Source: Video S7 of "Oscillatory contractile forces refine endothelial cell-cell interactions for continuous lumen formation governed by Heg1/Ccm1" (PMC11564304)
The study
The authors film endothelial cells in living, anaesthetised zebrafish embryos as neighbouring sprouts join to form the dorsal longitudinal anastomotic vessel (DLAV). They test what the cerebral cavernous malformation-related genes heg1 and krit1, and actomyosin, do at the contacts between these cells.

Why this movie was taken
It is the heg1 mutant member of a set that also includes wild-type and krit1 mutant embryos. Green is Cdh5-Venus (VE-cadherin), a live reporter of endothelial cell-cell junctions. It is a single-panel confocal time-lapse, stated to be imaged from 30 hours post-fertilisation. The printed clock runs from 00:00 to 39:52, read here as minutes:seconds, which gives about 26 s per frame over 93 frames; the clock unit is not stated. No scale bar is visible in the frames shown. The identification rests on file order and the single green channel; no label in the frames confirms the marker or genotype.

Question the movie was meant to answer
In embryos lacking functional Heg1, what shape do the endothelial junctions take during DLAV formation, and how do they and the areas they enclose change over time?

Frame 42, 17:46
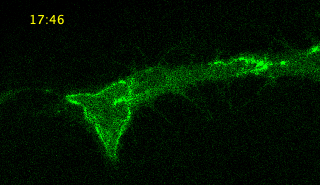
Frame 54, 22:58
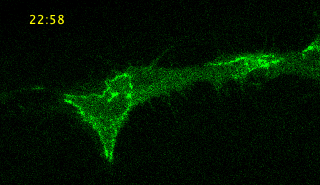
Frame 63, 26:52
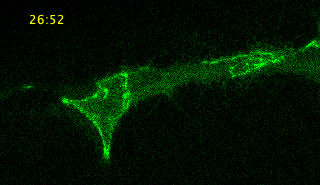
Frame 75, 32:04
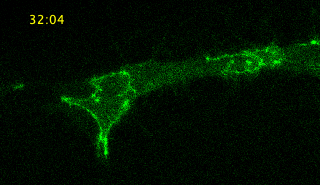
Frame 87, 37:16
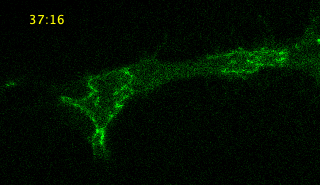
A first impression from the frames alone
The bar breaks and its free piece moves together with the dorsal step across the enclosed area, then parks. Seen: the sag in the dorsal side deepens toward the bar's free end (frames 42-48). The bar then splits (about frames 48-53), leaving bright VE-cadherin on the inner boundary and a free piece in the middle. Between about frames 54 and 66 the free piece and the foot of the step both shift away from the inner boundary with a roughly constant gap, before they visibly touch (about 69-71). From about frame 74 the piece separates ventrally and hardly moves in the field while the surrounding outline keeps changing. Inference: the sag and the bar end may have been linked by an unlabelled actomyosin strand or membrane fold that pulled them together, snapped the bar and carried the piece away. This goes beyond passive detachment. Known from the cited paper in the notes: VE-cadherin clusters leave junctions into the apical area in rasip1 mutants, and Heg1 regulates Rasip1 recruitment; this movie does not show Rasip1.

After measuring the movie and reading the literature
Inner junction strip breaks and crosses the ring
In one heg1 mutant movie, a bright strip of cell-adhesion protein breaks away from one side of a junction ring, moves alongside the opposite side for about seven minutes, merges with it and then leaves a fading dot; what moves it is unknown.

As two sprouts join, VE-cadherin outlines the patch where endothelial cells face each other. In this heg1 mutant a triangular ring carries a bright bar jutting inward from its inner side. This report concerns one event in one ring.

A negative test comes first. I had thought that the broken piece was visibly joined to the opposite, dorsal step from frame 51. The signal between them is high (101-137), but in 0 of 17 frames does it exceed what blur from two nearby bright objects predicts. A connection is therefore not shown, and neither is an empty gap.

What is seen holds up. Over frames 47-51 the labelled path from bar to inner boundary fades, reaching the interior level by about frame 60, and bright protein stays behind on the boundary. Over frames 52-67 the piece and the step both move about 0.81 px per frame, against 0.36 for the inner boundary and about 0.2 for the tip and stalk. Two separate peaks are resolved in 17 of 17 frames from 51 to 67, and the centre-to-edge distance stays 7.0-10.5 px. They look merged from about frame 68. Around frames 73-77 a dot leaves ventrally, hardly moves in the image and fades.

The cause is untested. A private tether should make the piece and step jitter together. Their raw correlation (0.76) is no better than that of piece and stalk (0.79), and after shared motion is removed it is not significant (0.43, p=0.10; increments 0.13). Sixteen frames make this a weak test. No myosin or depth was imaged here. The paper reports reduced junctional myosin and apical myosin not different from wild type in heg1 mutants, which does not exclude a local pull. A fold turning in depth could look the same in projection.

I favour a junction-derived fragment that detaches, travels with the step region and re-joins, at about 0.5. Detachment and re-attachment of such fragments are reported in rasip1 mutants by the same laboratory, and heg1 morphants appeared to keep junction protein inside rings. The source paper itself finds heg1 apical areas largely clear.

The full sequence appeared in 0 of 5 other movies, on sampled frames; interior dots appeared in 2 of 5, one wild type and one krit1. The paper shows frame 51 of this movie in Fig. 4D without describing the event. The Fig. S2 image could not be opened. What is left as new is one heg1 example of a strand keeping pace with the opposite side of its ring.

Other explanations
Fold or crossing of one continuous junction at another depth, with breaking and joining apparent only in projection: about 0.25. For: twisted junctions with 1.4 µm depth offset were shown in krit1; the Methods use projections. Against: nothing decisive; the steady offset over 16 frames fits a fold too.
Unlabelled strand or membrane fold pulls bar and sag together and snaps the bar (first reader): about 0.12. For: approach before the break and equal net velocity. Against: no significant fluctuation correlation once shared motion is removed (weak test, n=16); heg1 mutants show reduced junctional Myl9a and apical Myl9a not different from wild type, which does not exclude a local pull.
Cluster moved by apical flow, nearness to the step incidental: about 0.08. For: apical movement is known in rasip1 mutants. Against: equal net velocity to the step.
Drift, bleaching or display alone: about 0.05. Against: boundary, stalk and tip move far less; no repeated frames.

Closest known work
PMC11550478 (nearest; opened at passages): in rasip1 mutants Cdh5 clusters and linear fragments detach from junctions, move into the apical area, disperse, aggregate or re-attach; a few apical particles occur in wild type, where photoconverted ones are incorporated into the ring. Same: vessel, reporter, detachment and re-joining. Left as new: one heg1 example in which a strand keeps pace with the opposite side of the ring before merging.
PMC8380458 (opened at passages): reticulated junctions inside rings in rasip1 mutants; heg1 and ccm1 morphants show junction detachment in intersegmental vessels and Pecam1-EGFP that appeared not entirely cleared from apical compartments in the DLAV. Same: junctional material left inside rings after heg1 loss. Differs: no tracked crossing of a strand in the passages read.
PMC11564304 (source paper, opened): zigzag and twisted heg1 junctions; loop retraction in wild type (Video S10). Differs: no internal bar followed.
PMC6119192 (abstract only): a new junction forms ahead in junction-based lamellipodia and merges with the proximal one. Differs: no detached internal strand in the abstract.

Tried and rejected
Labelled bridge from piece to step at frames 51-67: the raw link of 101-137 looked clear but 0 of 17 frames exceed the blur prediction. Withdrawn. Before about frame 50 that test is invalid, because the bar itself is used as the piece's blur profile.
Fluctuation coupling: raw r=0.76 is matched by stalk 0.79 and tip 0.72; partial r=0.43 (p=0.10) and 0.13 (p=0.64). Not significant, low power.
Drift as sole cause: rejected from slopes. Whole-field phase correlation is dominated by the ring; only the right half was used.
Intensity conservation through the merger: unusable, since the mask picks up junction signal.
The left-boundary control named in the header of a check was not computed.
The piece tracker mixes with junction signal around frames 70-74 and follows noise after about 84; the WT dot tracker lost its target after about frame 71.
The krit1 S13 dot is also bright in red at some frames, so it is only a weak analogue.

